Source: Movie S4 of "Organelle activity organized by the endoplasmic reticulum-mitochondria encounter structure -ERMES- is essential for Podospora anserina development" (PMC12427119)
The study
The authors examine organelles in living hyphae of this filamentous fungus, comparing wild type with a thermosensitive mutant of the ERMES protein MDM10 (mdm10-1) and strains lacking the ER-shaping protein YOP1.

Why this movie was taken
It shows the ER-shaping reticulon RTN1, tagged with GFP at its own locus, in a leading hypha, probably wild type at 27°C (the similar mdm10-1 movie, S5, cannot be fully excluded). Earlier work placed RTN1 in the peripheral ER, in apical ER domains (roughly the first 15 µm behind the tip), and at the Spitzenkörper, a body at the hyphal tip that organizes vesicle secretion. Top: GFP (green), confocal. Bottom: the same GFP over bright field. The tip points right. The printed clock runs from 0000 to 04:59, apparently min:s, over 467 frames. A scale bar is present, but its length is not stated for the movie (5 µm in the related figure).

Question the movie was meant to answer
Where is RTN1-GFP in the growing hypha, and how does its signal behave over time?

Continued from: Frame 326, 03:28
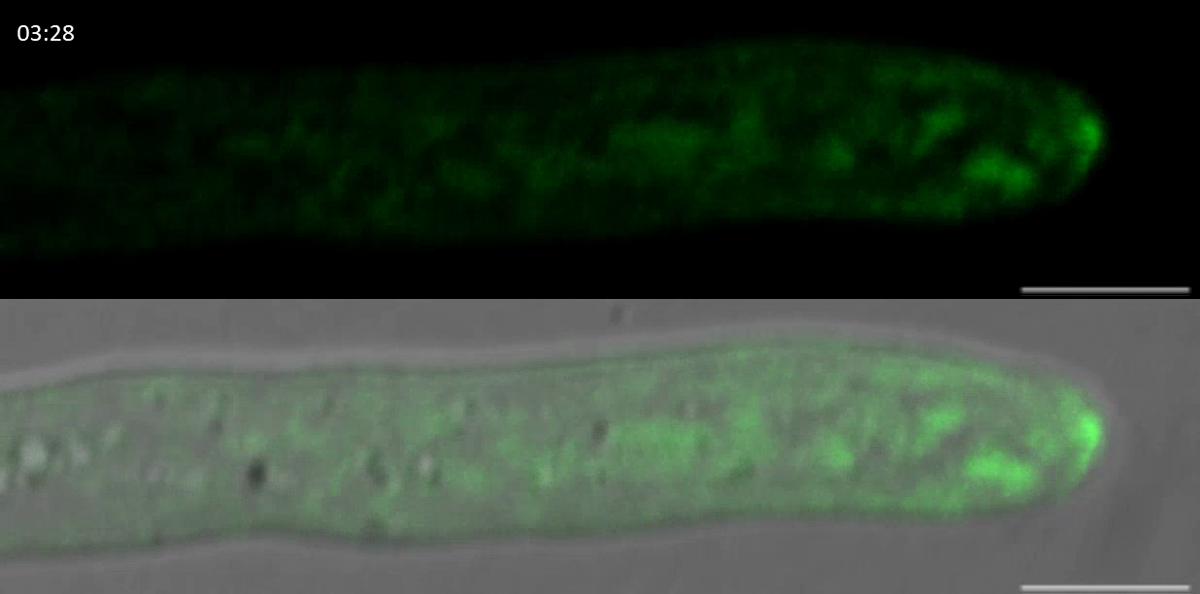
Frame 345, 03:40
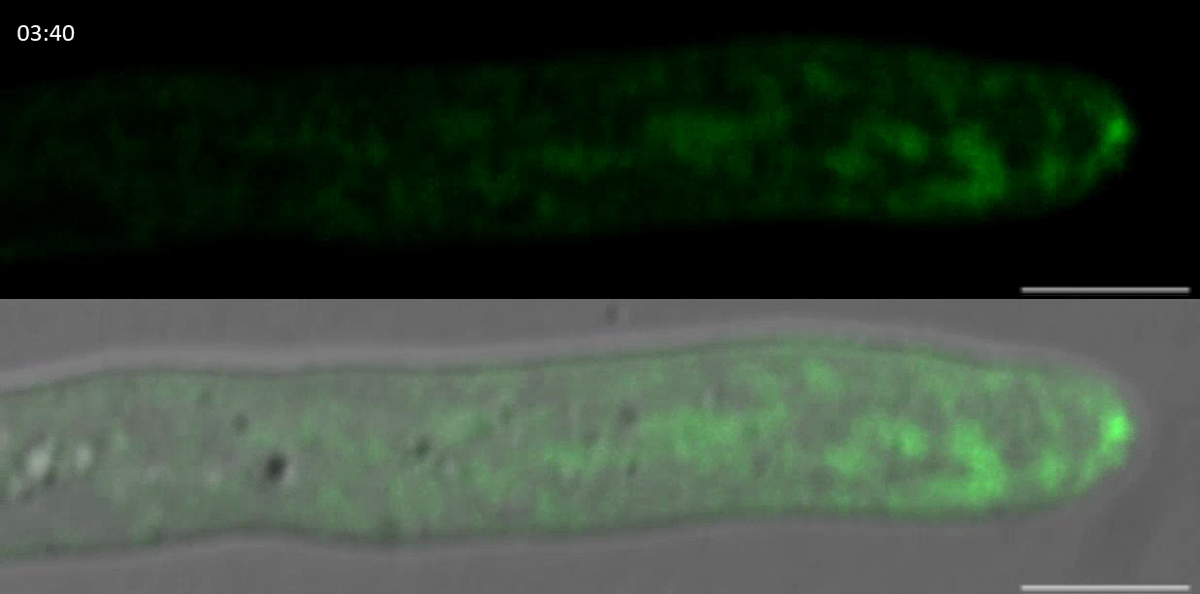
The separate RTN1-bearing ER domains behind the apex gather into one branched group, mostly by moving rearward and reshaping. The strongest domain stretches into an oblique strand by 03:30, draws its tip-facing end back, and meets cortical RTN1 along its flank by 03:34. The opposite patch broadens, then flattens toward the axis. By 03:37 the two make a nearly continuous network, and by 03:40 a thick curved band opens rearward. These domains end about 0.15–0.2 scale bar farther back, while a large dark granule drifts about 0.1 forward, so cytoskeletal pulling or RTN1 redistribution fits better than flow. Contact need not mean fusion.

The axial patch farther back, which I described as possibly tethered, now shifts forward by about 0.2 scale bar, so any tether was temporary.

The apical focus tightens from its crescent into a compact spot by 03:37, then gains a short tail along the dome, but it does not regain its earlier brightness: it stays about a third dimmer than at 03:17. Shape and RTN1 content, or focus, therefore vary separately. Growth continues at roughly its earlier pace (about 0.19 scale bar in 12 s) throughout.

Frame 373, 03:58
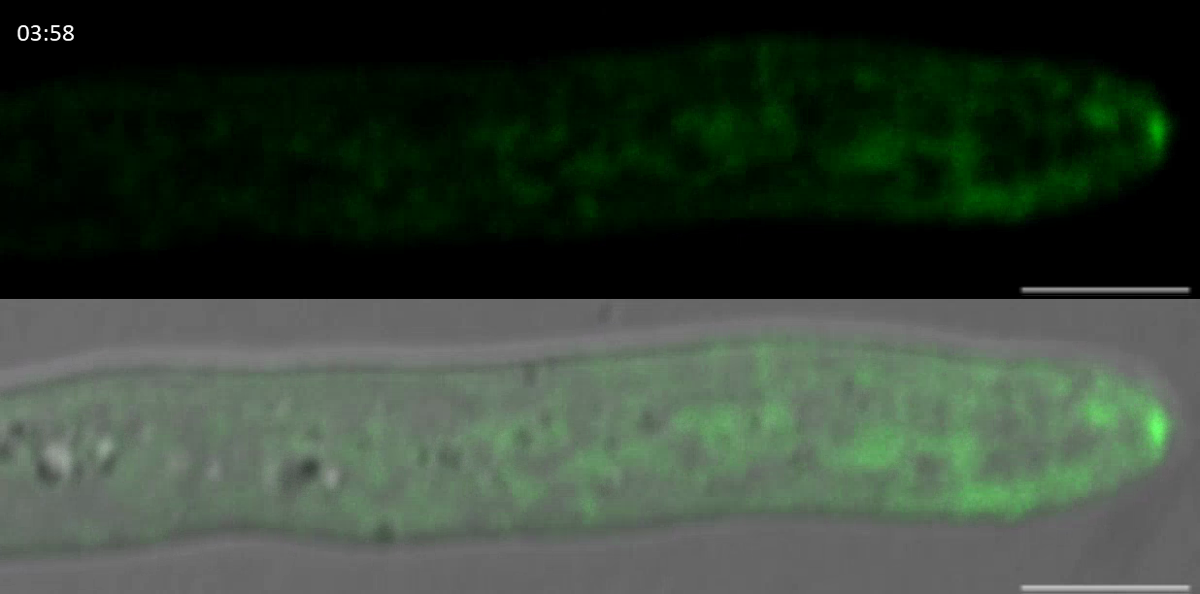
The branched RTN1-bearing ER behind the apex opens into a looser network. The thick curved band unbends by 03:44 into a long strand along one flank, leaving an axial strand beside it, and a gap between them widens to 03:49. By 03:58 a thin crosswise strand links them again beside a rounded RTN1-poor space, so this ER joins and parts over seconds. The front of the axial strand stays almost in place as the tip advances, opening a larger RTN1-poor region behind the dome, probably cytoplasm or organelles that ER has not yet entered. Within about 3 s at the end, an RTN1 patch brightens just behind the apex, through local gathering or a focal shift.

The axial patch farther back becomes mottled and moves forward about as far as the large dark granule (nearly 0.2 scale bar), so it now seems to follow the flow.

The apical focus loses its tail by 03:46, then flattens against the apex. Growth continues at about 0.2 scale bar in 18 s, slightly slower than before but within measurement error.

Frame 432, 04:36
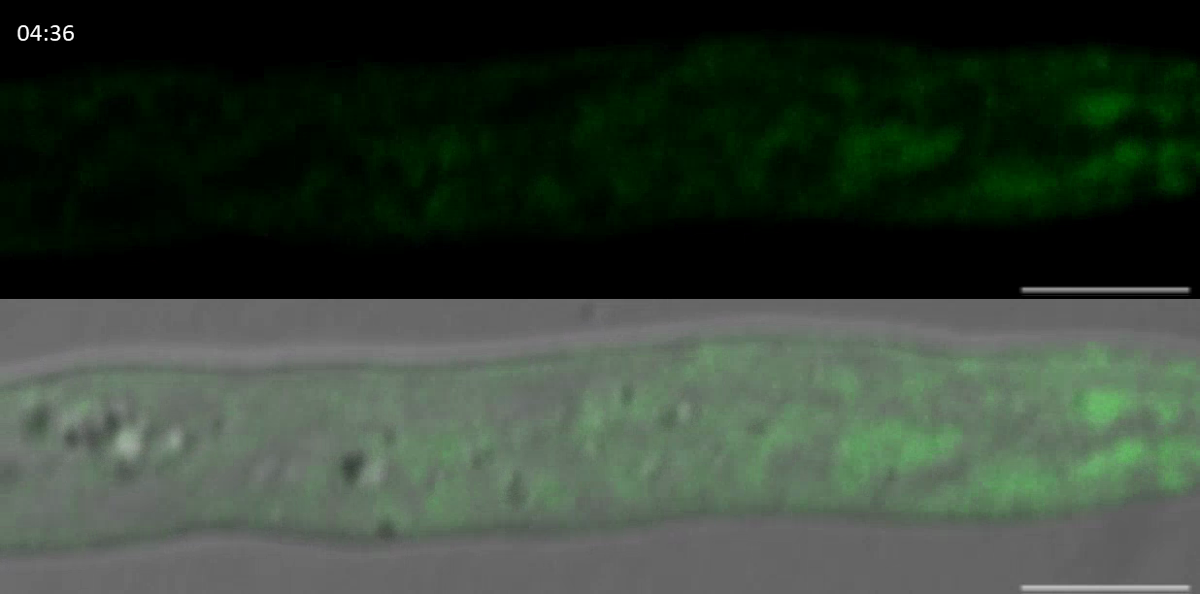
The growing tip carries its RTN1 focus out of view, while some of the RTN1-bearing ER behind it stays put and some remodels. The focus, dim since about 03:28, brightens by about a quarter between 04:05 and 04:11 as the tip advances at its usual pace (about 0.17 scale bar in 13 s). Since it can recover, bleaching alone does not explain that dim spell; RTN1 supply or focal position probably does. The focus crosses the edge of the field after 04:18, so its absence at 04:36 means only that the apex has left the field.

The crosswise link disappears by 04:11, leaving a separate axial RTN1 strand that keeps nearly the same place to the end, although the wall itself slides back by about 0.1 scale bar. Dark granules meanwhile drift forward by 0.1 to 0.5, most of them farther than this strand, so the ER lags the flow, perhaps through cytoskeletal attachment.

Near the apex, the patch bends into a hook around a rounded RTN1-poor space by 04:11 and initially moves forward with the tip. After 04:18 the hook opens into an oblique strand. By 04:36 compact patches and short strands occupy the region, so this arrangement too lasts only seconds.

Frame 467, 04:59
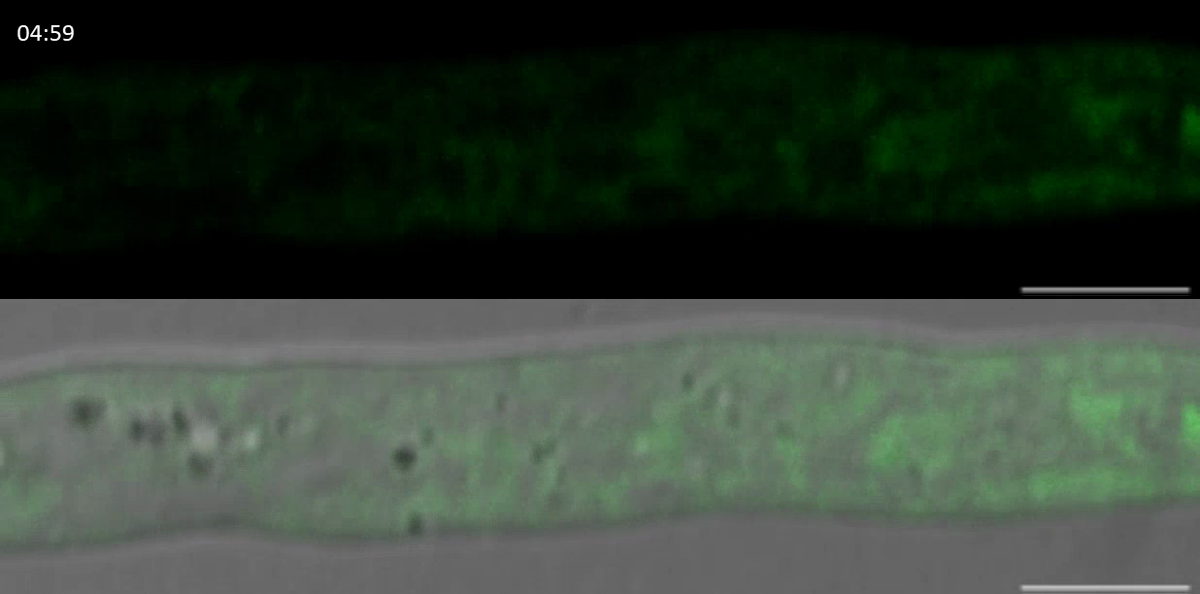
RTN1-bearing ER left behind by the apex keeps remodelling without following the forward cytoplasmic flow. The two strongest patches draw together into a short crosswise body by 04:47–04:51, then fade almost in place into a diffuse patch. The axial strand rounds up by 04:51 into a hazy ring around an RTN1-poor centre, perhaps an organelle wrapped by ER, and shifts forward by 0.1 scale bar at most. RTN1 along one flank meanwhile draws out into a longer cortical band.

Dark granules advance unequally, by about 0.2–0.45 scale bar. One against the wall moves only about 0.2, but so do some in the interior, so slower flow at the wall does not account for the differences; selective transport is possible. A compact RTN1 body appears at the field edge from 04:55. It is probably a subapical domain, since both side walls run on beyond it.

Overall, RTN1 kept a persistent, shape-changing focus at the growing tip while that was visible, with short-lived ER domains behind it. Bleaching or focus could contribute to the late dimming.

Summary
The hypha grows only at its apex, where secretion adds membrane and wall. From 0000 to 03:40 the tip crosses the field by about 2.9 scale bars. A mark outside the hypha and the wall contour drift backward by about 0.4 bar, so true growth is nearer 4.5 µm/min (if the bar is 5 µm) than my earlier 4. This slow drift hardly affects short-interval comparisons.

RTN1 stays focused at the tip until the tip leaves view after 04:18, trailing a wedge at 01:06 and spreading into a crescent from 03:23. The focus also loses over a third of its brightness between 03:17 and 03:28, stays dim to about 04:05, and partly recovers by 04:11. Behind it, RTN1-bearing ER condenses, joins and parts within seconds: domains gather from 02:18 to 02:32, join and narrow to a dim bridge from 02:43 to 02:55, form a cage by 03:12, and branch at 03:40. Similar fusion, division and directional movement of apical ER is known in this fungus (PMC8546617). Some domains retreat or stay put while granules drift forward at unequal speeds. Individual domains are short-lived, but the zone containing them advances with the tip. Motors, tethering and membrane redistribution are plausible causes, none tested here.

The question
The movie answers the question clearly for where RTN1 is and partly for how its signal behaves. RTN1-GFP forms a compact focus at the extreme tip, plus patches and strands along the cortex and axis (0000, 02:43). The brighter domains lie mostly within about three scale bars of the tip (0000, 03:40), matching the reported 15 µm if the bar is 5 µm; weaker mottling extends farther back. The focus persists while the domains remodel (02:00, 02:43, 03:40). By 04:59 the apex is outside the field. Without a vesicle marker here, Spitzenkörper identity rests on earlier FM4-64 staining (PMC8546617). A single focal plane, a focus brightness clipped for about the first three minutes, and possible bleaching limit readings of intensity; strain and temperature remain unconfirmed.

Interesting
1. Growth continues at about the same speed while the focus becomes a crescent (03:23–03:28) and while it stays dim afterward. Vesicle delivery may tolerate rearrangement or loss of RTN1 membrane. I am fairly sure of the change but unsure of its meaning, since a focal shift could dim the focus. Time-lapse of RTN1 with FM4-64 or an exocyst marker would show whether the Spitzenkörper spreads too.

2. Some ER moves rearward while granules drift forward (02:03–02:12, 02:32–02:43). This suggests motor pulling or membrane tension; I am moderately sure it is not flow, but RTN1 redistribution or focus could contribute. Fast volumetric imaging with an ER-lumen marker, then separate microtubule and actin inhibition, would test this.

3. The focus usually looks separate from the subapical ER, yet strands or necks join it briefly at 37–46 s, 01:10–01:17 and 01:45, and the focus dims for some seconds as the last one parts. RTN1 may enter or leave through transient ER contacts, or thin links may be unresolved; this is speculative. Photobleaching the focus, or photoactivating RTN1 behind it, during super-resolution imaging would reveal its supply.

